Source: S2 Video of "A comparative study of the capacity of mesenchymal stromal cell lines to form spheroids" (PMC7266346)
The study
The authors culture primary human bone marrow mesenchymal stromal cells (MSCs) and three bone marrow stromal cell lines (human HS-27a and HS-5, mouse MS-5) in methylcellulose-based medium, and compare whether they form spheroids, and the size, proliferation and death of the cells in culture.

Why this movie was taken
It is the HS-27a example in a set of four time-lapse films, one per cell type. HS-27a is a human line immortalised with papillomavirus E6/E7 genes. About 30,000 cells were seeded in one well of a U-bottomed 96-well plate, in medium with 0.5% methylcellulose (MethoCult SF H4236), and kept in a cage incubator with controlled temperature and CO2. Single panel, greyscale transmitted light on a Nikon Eclipse TI-S; no fluorescent marker is described. The printed clock (h:min) runs from 00:00 to 23:40, about 5 min per distinct frame, judging from the clock and frame count. Scale bar 200 µm.

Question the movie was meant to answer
How do HS-27a cells arrange themselves during the first day after seeding, do they gather together, and if so, when and into what shape?

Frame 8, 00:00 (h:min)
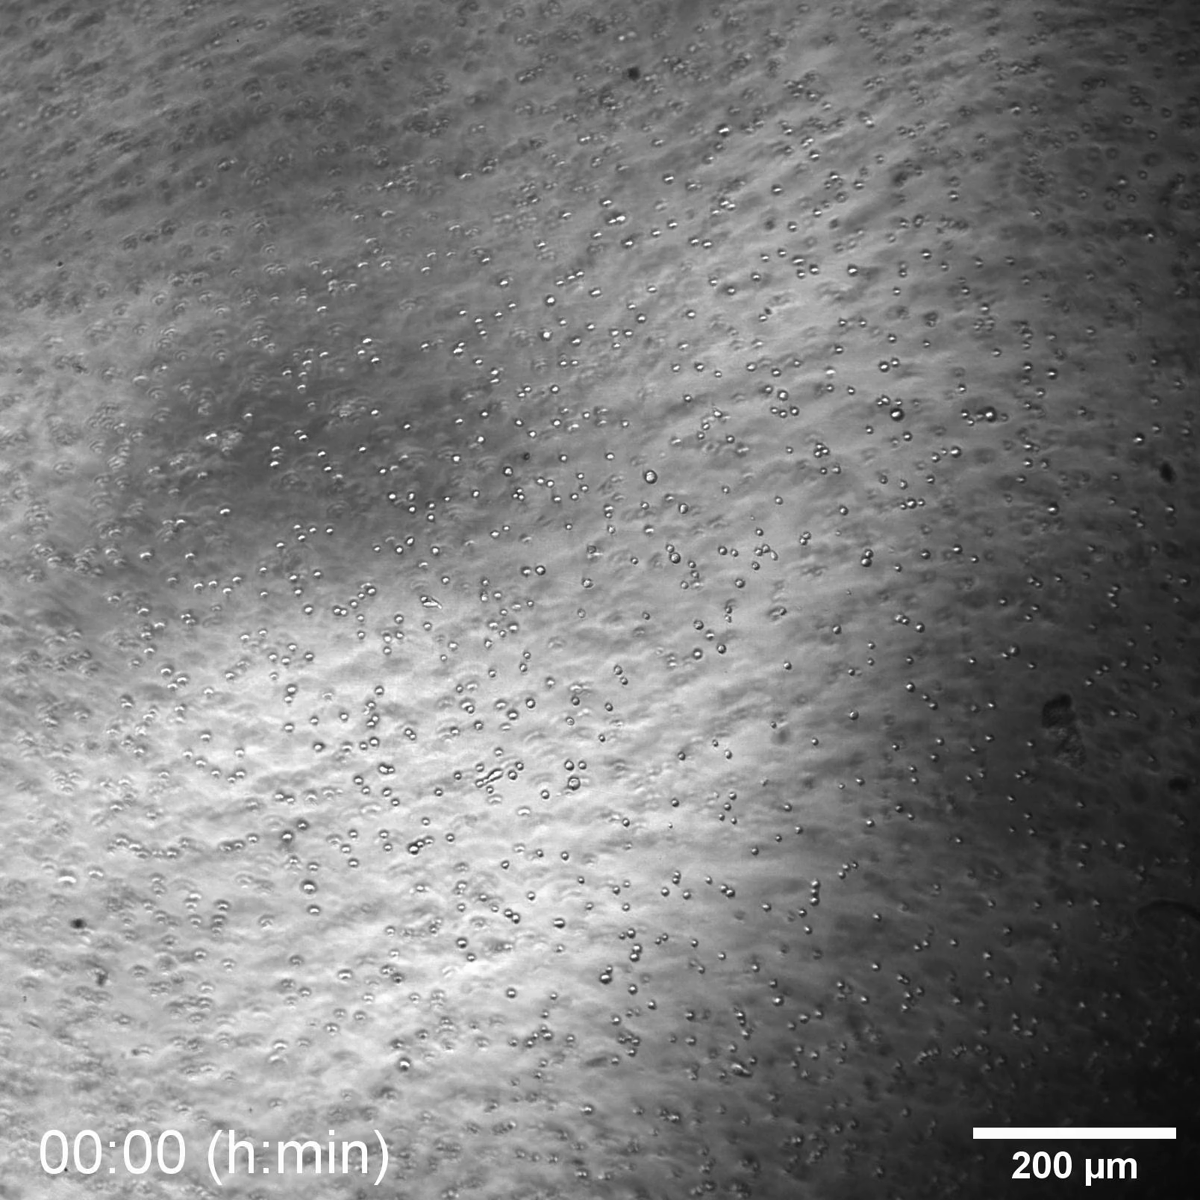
HS-27a cells are stromal cells from human bone marrow, immortalised with papillomavirus E6/E7, which disable p53 and Rb and so relax control of the cell cycle. On a flat dish such cells attach through integrins, spread and crawl. Here, methylcellulose thickens the medium and the U-shaped well offers a slope, so cells probably sink slowly toward the lowest point while having little firm surface to pull on. In other spheroid systems, neighbours that meet first link through integrins bound to secreted matrix such as fibronectin, then through cadherins, and actomyosin contraction compacts the loose aggregate into a ball. The film asks whether HS-27a cells take these steps within a day, and what shape results.

At the start, the population is a suspension of individual cells. Nearly all are rounded, roughly 7–8 µm across by the scale bar, as expected after detachment, when stress fibres and focal adhesions have been dismantled. They are scattered across the whole field with no common centre. Some are sharp and others blurred, so they lie at different depths, still suspended or resting on the curved wall. A few pairs and short rows touch, but a single image cannot distinguish adhesion, incomplete dissociation, recent division or chance overlap. No aggregate has formed.

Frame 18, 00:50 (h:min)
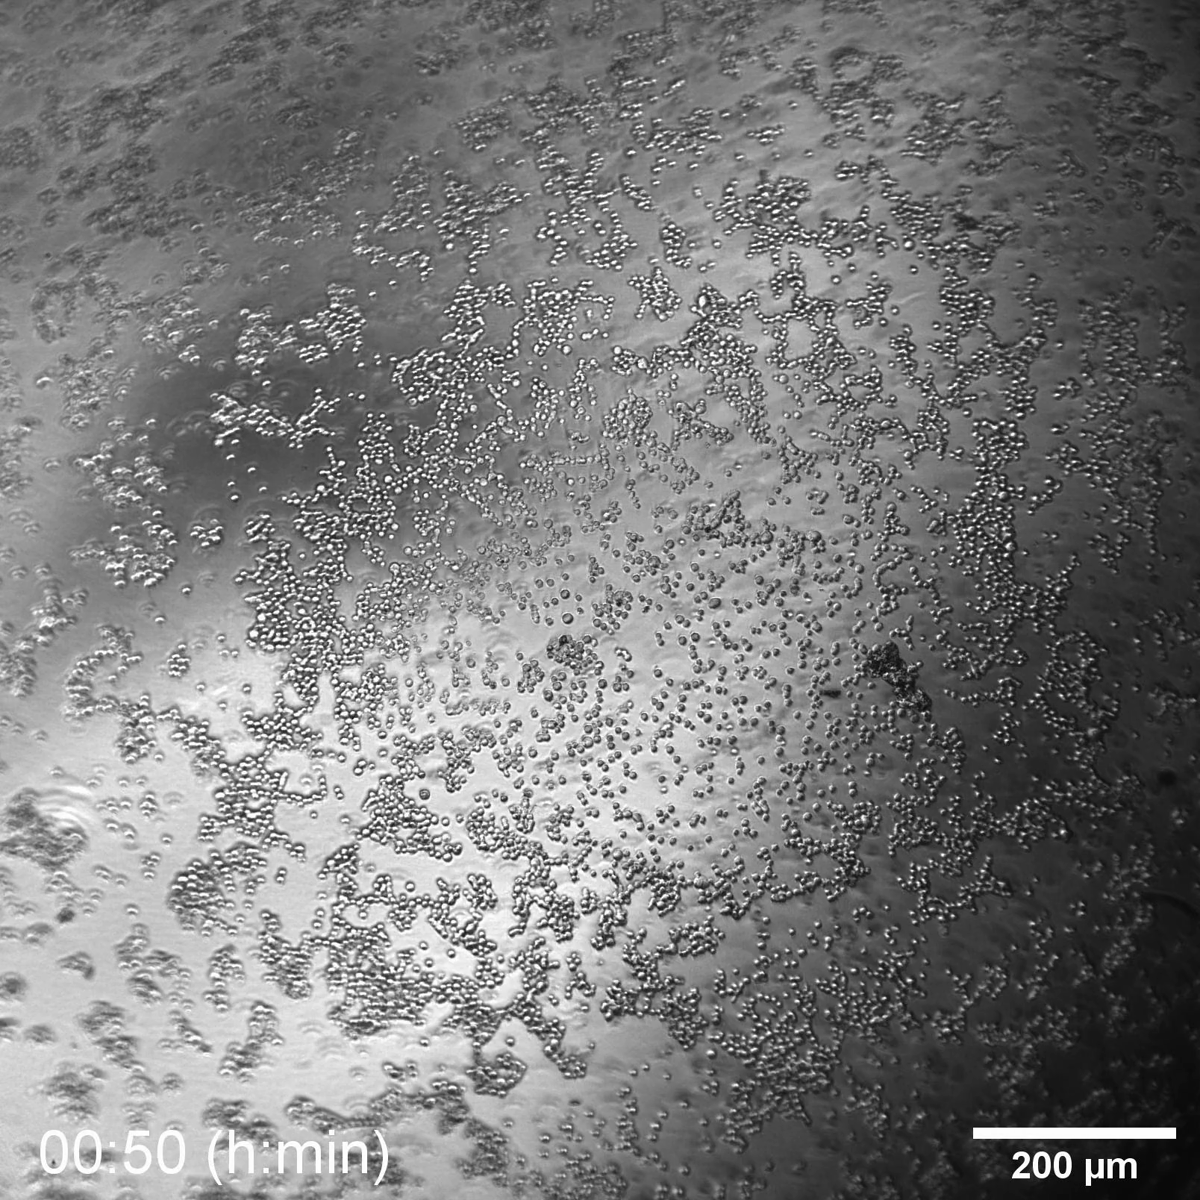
HS-27a cells are settling out of suspension and making their first contacts. The haze of out-of-focus cells clears as many more sharp, round cells appear on the well floor. Sedimentation explains this gain, since 50 minutes is too short for division to multiply the population so much. Most cells land within the hour, faster than my earlier "sink slowly" implied.

Short chains appear at about 25–35 minutes, then merge quickly by 00:50 into branching strands and flat patches separated by bare gaps. The cells remain round, without visible spreading, so settling, sliding and flow probably bring them together more than crawling does. Once touching, they probably stick through integrin–matrix bridges and early cadherin bonds, although methylcellulose might also push cells together by depletion.

Contact is uneven: the middle still holds mostly single cells, while the surrounding zone is clustered. Individual outlines remain distinct, so this is loose aggregation without compaction, and no spheroid exists yet.

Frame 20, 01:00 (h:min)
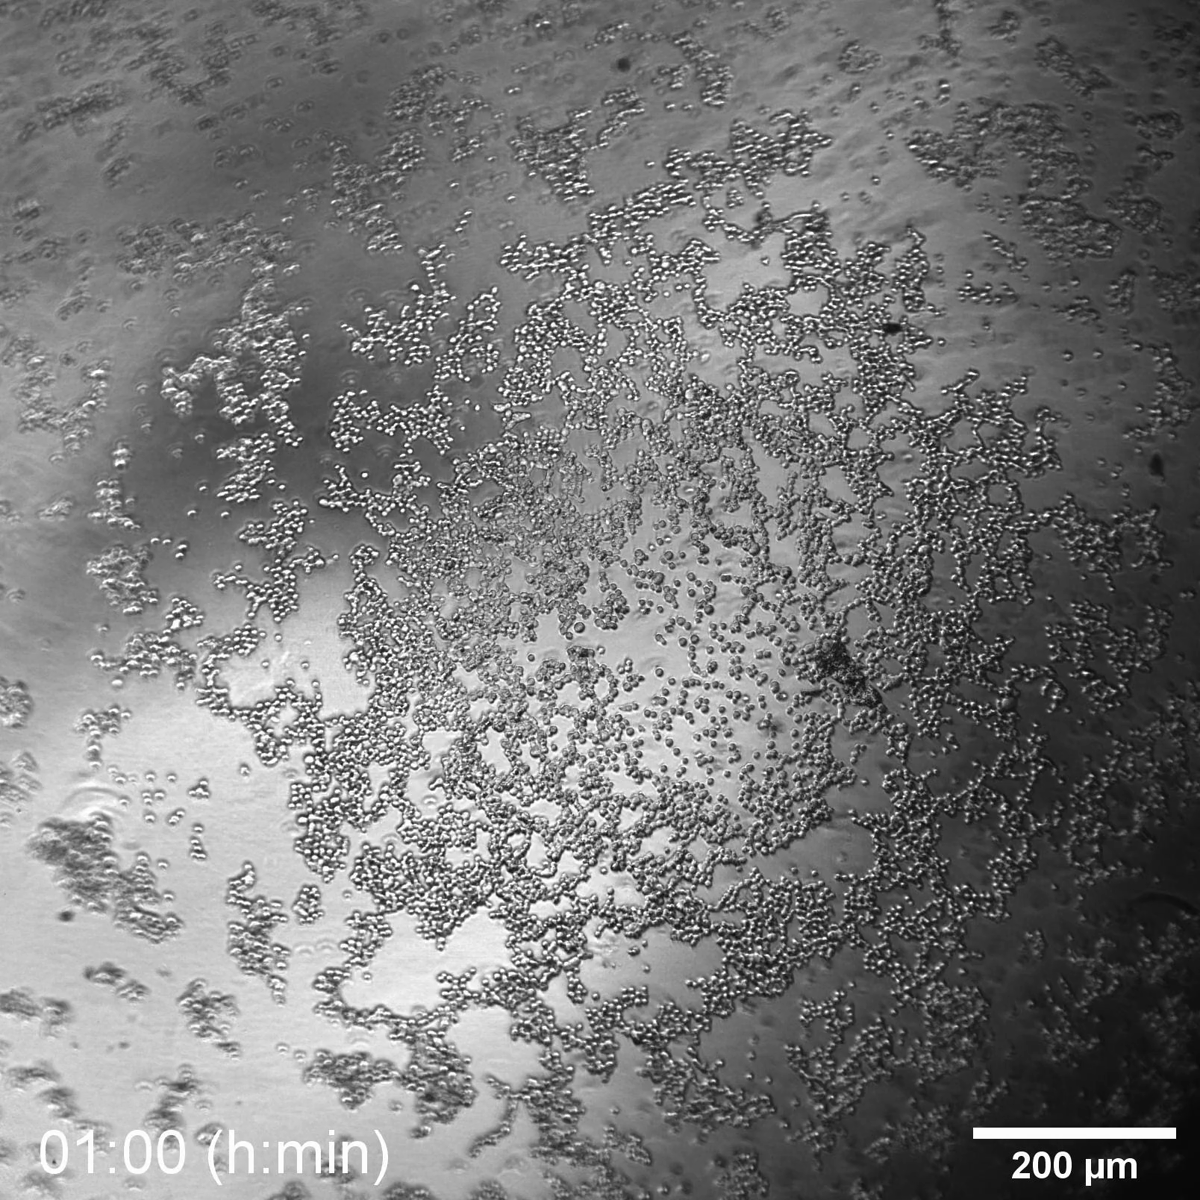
HS-27a cells are now converging on the bottom of the well, and their separate strands are joining into one loose, porous sheet. Outer patches shift inward from several sides, leaving barer ground behind, while the central zone of single cells shrinks as cells crowd in around it. A dark clump beside the centre moves inward by roughly 50 µm in 10 minutes, while material near the middle hardly moves.

About 5 µm/min is much faster than stromal cells usually crawl, and the cells are still round, so gravity probably slides them down the curved wall, perhaps helped by flow. This strengthens the earlier sliding explanation and shows that landing on the wall does not end a cell's descent. Neighbouring cells travel together in patches, consistent with early adhesion, though shared flow could also carry them.

Open gaps and distinct cell outlines remain, so the cells are gathering without visible compaction. Contraction by actomyosin is not needed to explain this stage.

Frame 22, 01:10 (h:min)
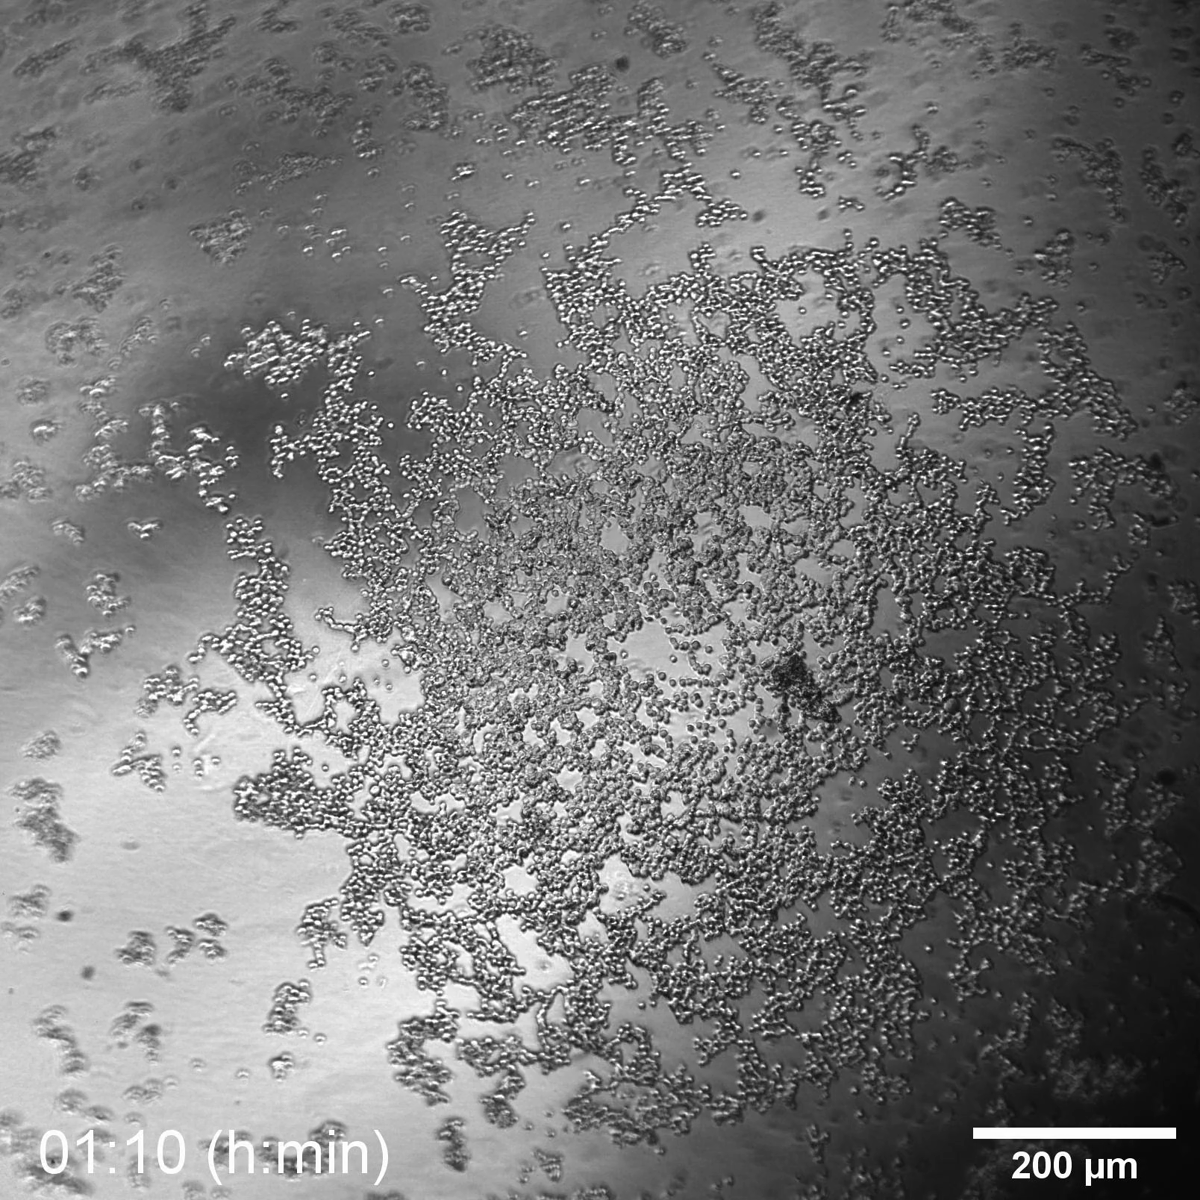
HS-27a cells keep draining toward the well bottom, and separate rafts of cells are docking onto the central sheet. One raft at the outer edge travels roughly 200 µm in 10 minutes, touches the sheet through a narrow bridge at about 01:05, then joins it broadly by 01:10. About 20 µm/min is far too fast for crawling and fits a heavy raft sliding down the slope, although inward flow could contribute. The dense clump near the centre covers only about 40 µm in the same time. Inside the sheet, cells close in on the same central place that the rafts have been heading for, and speed rises with distance from it. A slope that steepens outward would do this, but so would a sheet that shrinks evenly, so the pattern alone does not prove gravity.

The raft stays together over many cell diameters, which supports weak cell–cell adhesion, probably integrin–matrix bridges and early cadherin contacts, without proving it. Arriving cells crowd those already at the bottom, so the central zone of single cells shrinks to a small remnant and many gaps narrow. Round cell outlines remain distinct and the margin is ragged, so packing may still be passive, with no sign of a compact ball.

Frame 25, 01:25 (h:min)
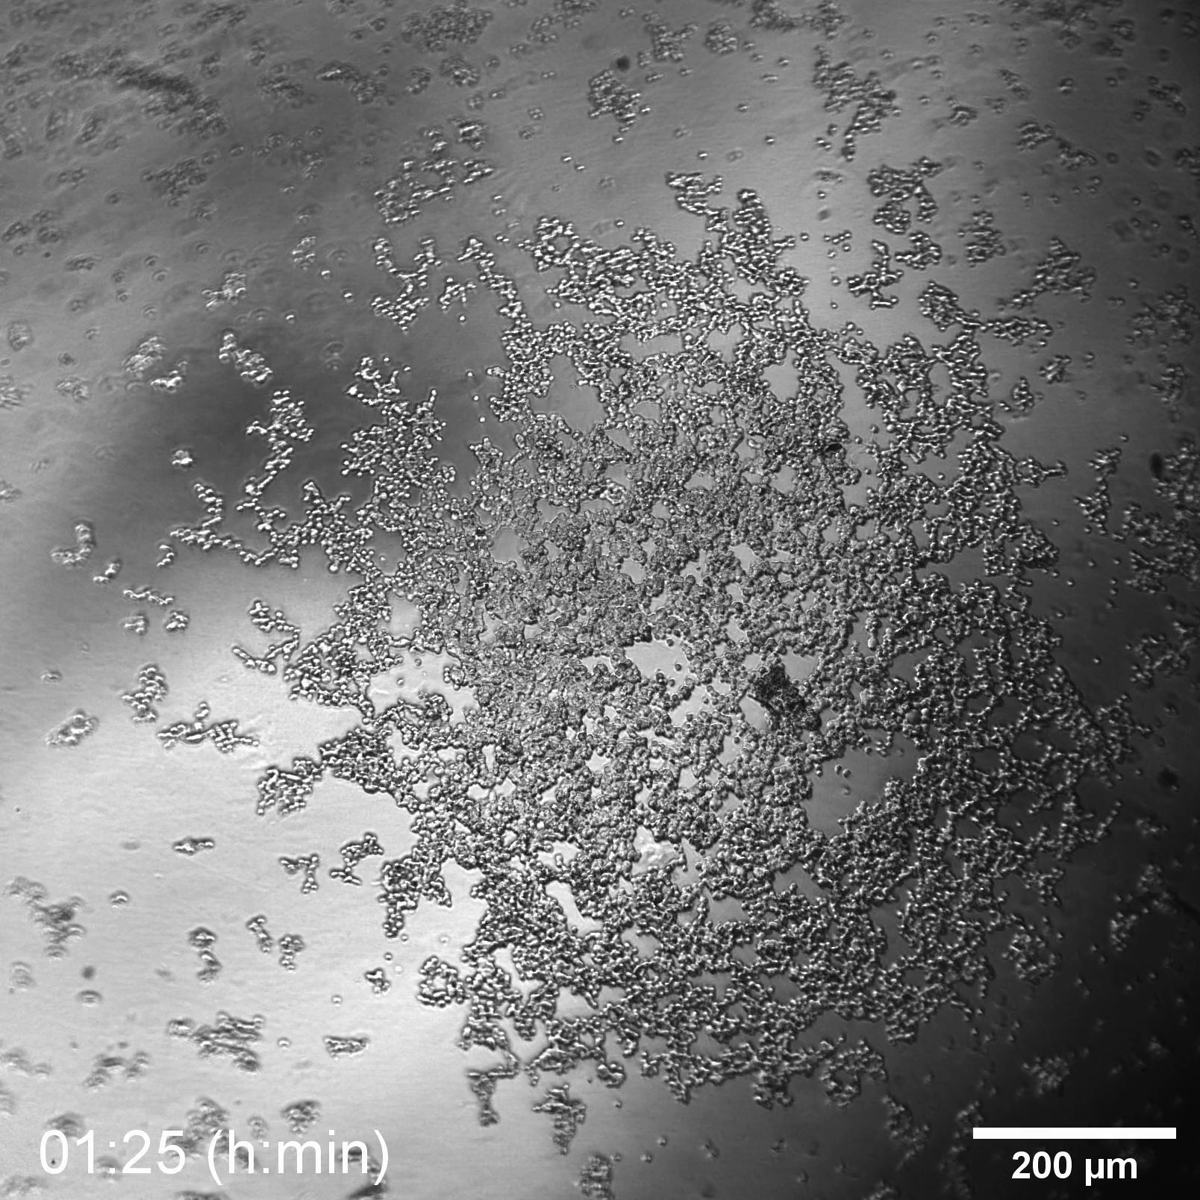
HS-27a cells are still sliding inward, but the gathered population now behaves more like a connected network than loose grains. Detached rafts outside the sheet move about 10–20 µm/min, slowing as they near it, and one reaches the tip of a projecting arm by 01:25. That arm itself advances only about 5–7 µm/min, while the dark clump near the centre creeps roughly 20 µm in 15 minutes, slower than before. Descent probably slows as the slope flattens and cells ahead resist being pushed.

The last single cells at the centre have mostly been swept into strands, leaving sharply bordered bare holes. Some gaps are squeezed into slits, yet others persist close to the well bottom. Unattached round cells should tend to fill such holes, so this strengthens the case for cell–cell adhesion, although jamming by friction could also prop them open.

Cells across the sheet also draw together by a similar fraction, about 17% in both directions. Such even shrinkage is what a linked network under tension would show. Its centre still lies less than 100 µm from the place where rafts had been converging, so sliding on the slope remains a sufficient explanation.

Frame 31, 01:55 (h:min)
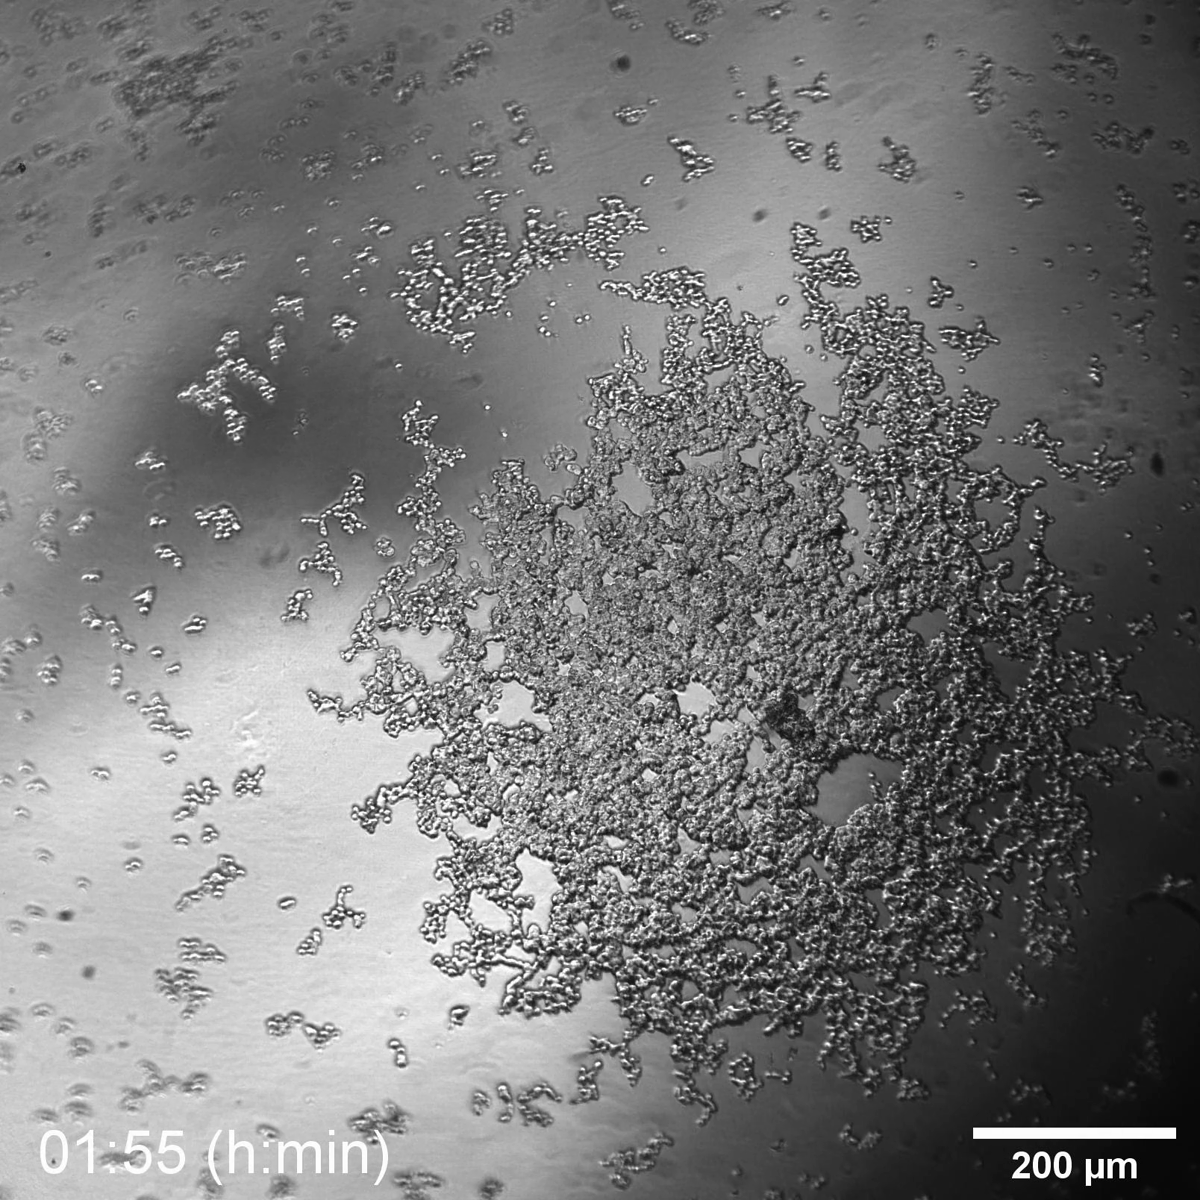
HS-27a cells now pull together as a connected sheet while late rafts keep docking. Over these 30 minutes the whole sheet shrinks by about a fifth in both directions, remarkably evenly, so many small central gaps close and a few larger holes remain. The upper and left margins retreat by very roughly 100 µm. The point about which the sheet shrinks lies beyond the dark clump, more than 200 µm from the place where free rafts converge. Central cells and the clump, which creeps about 25 µm, therefore move away from that meeting place.

If free rafts mark the bottom, sliding alone cannot drive cells away from it. Tension carried through cell contacts is more likely, with part of the sheet perhaps gripping the plastic. Actomyosin, spreading adhesion or depletion by methylcellulose could supply it; pushing by rafts could add to it, but the side receiving fewer rafts shrinks too.

Rafts also create holes: along the left and lower-left edge, arriving chains dock between 01:35 and 01:50 and fence off bare ground. Their arms stay branched, consistent with cells sticking where they first touch. The large hole beside the clump keeps its size. Cells remain round and individually visible, and the outline is ragged.

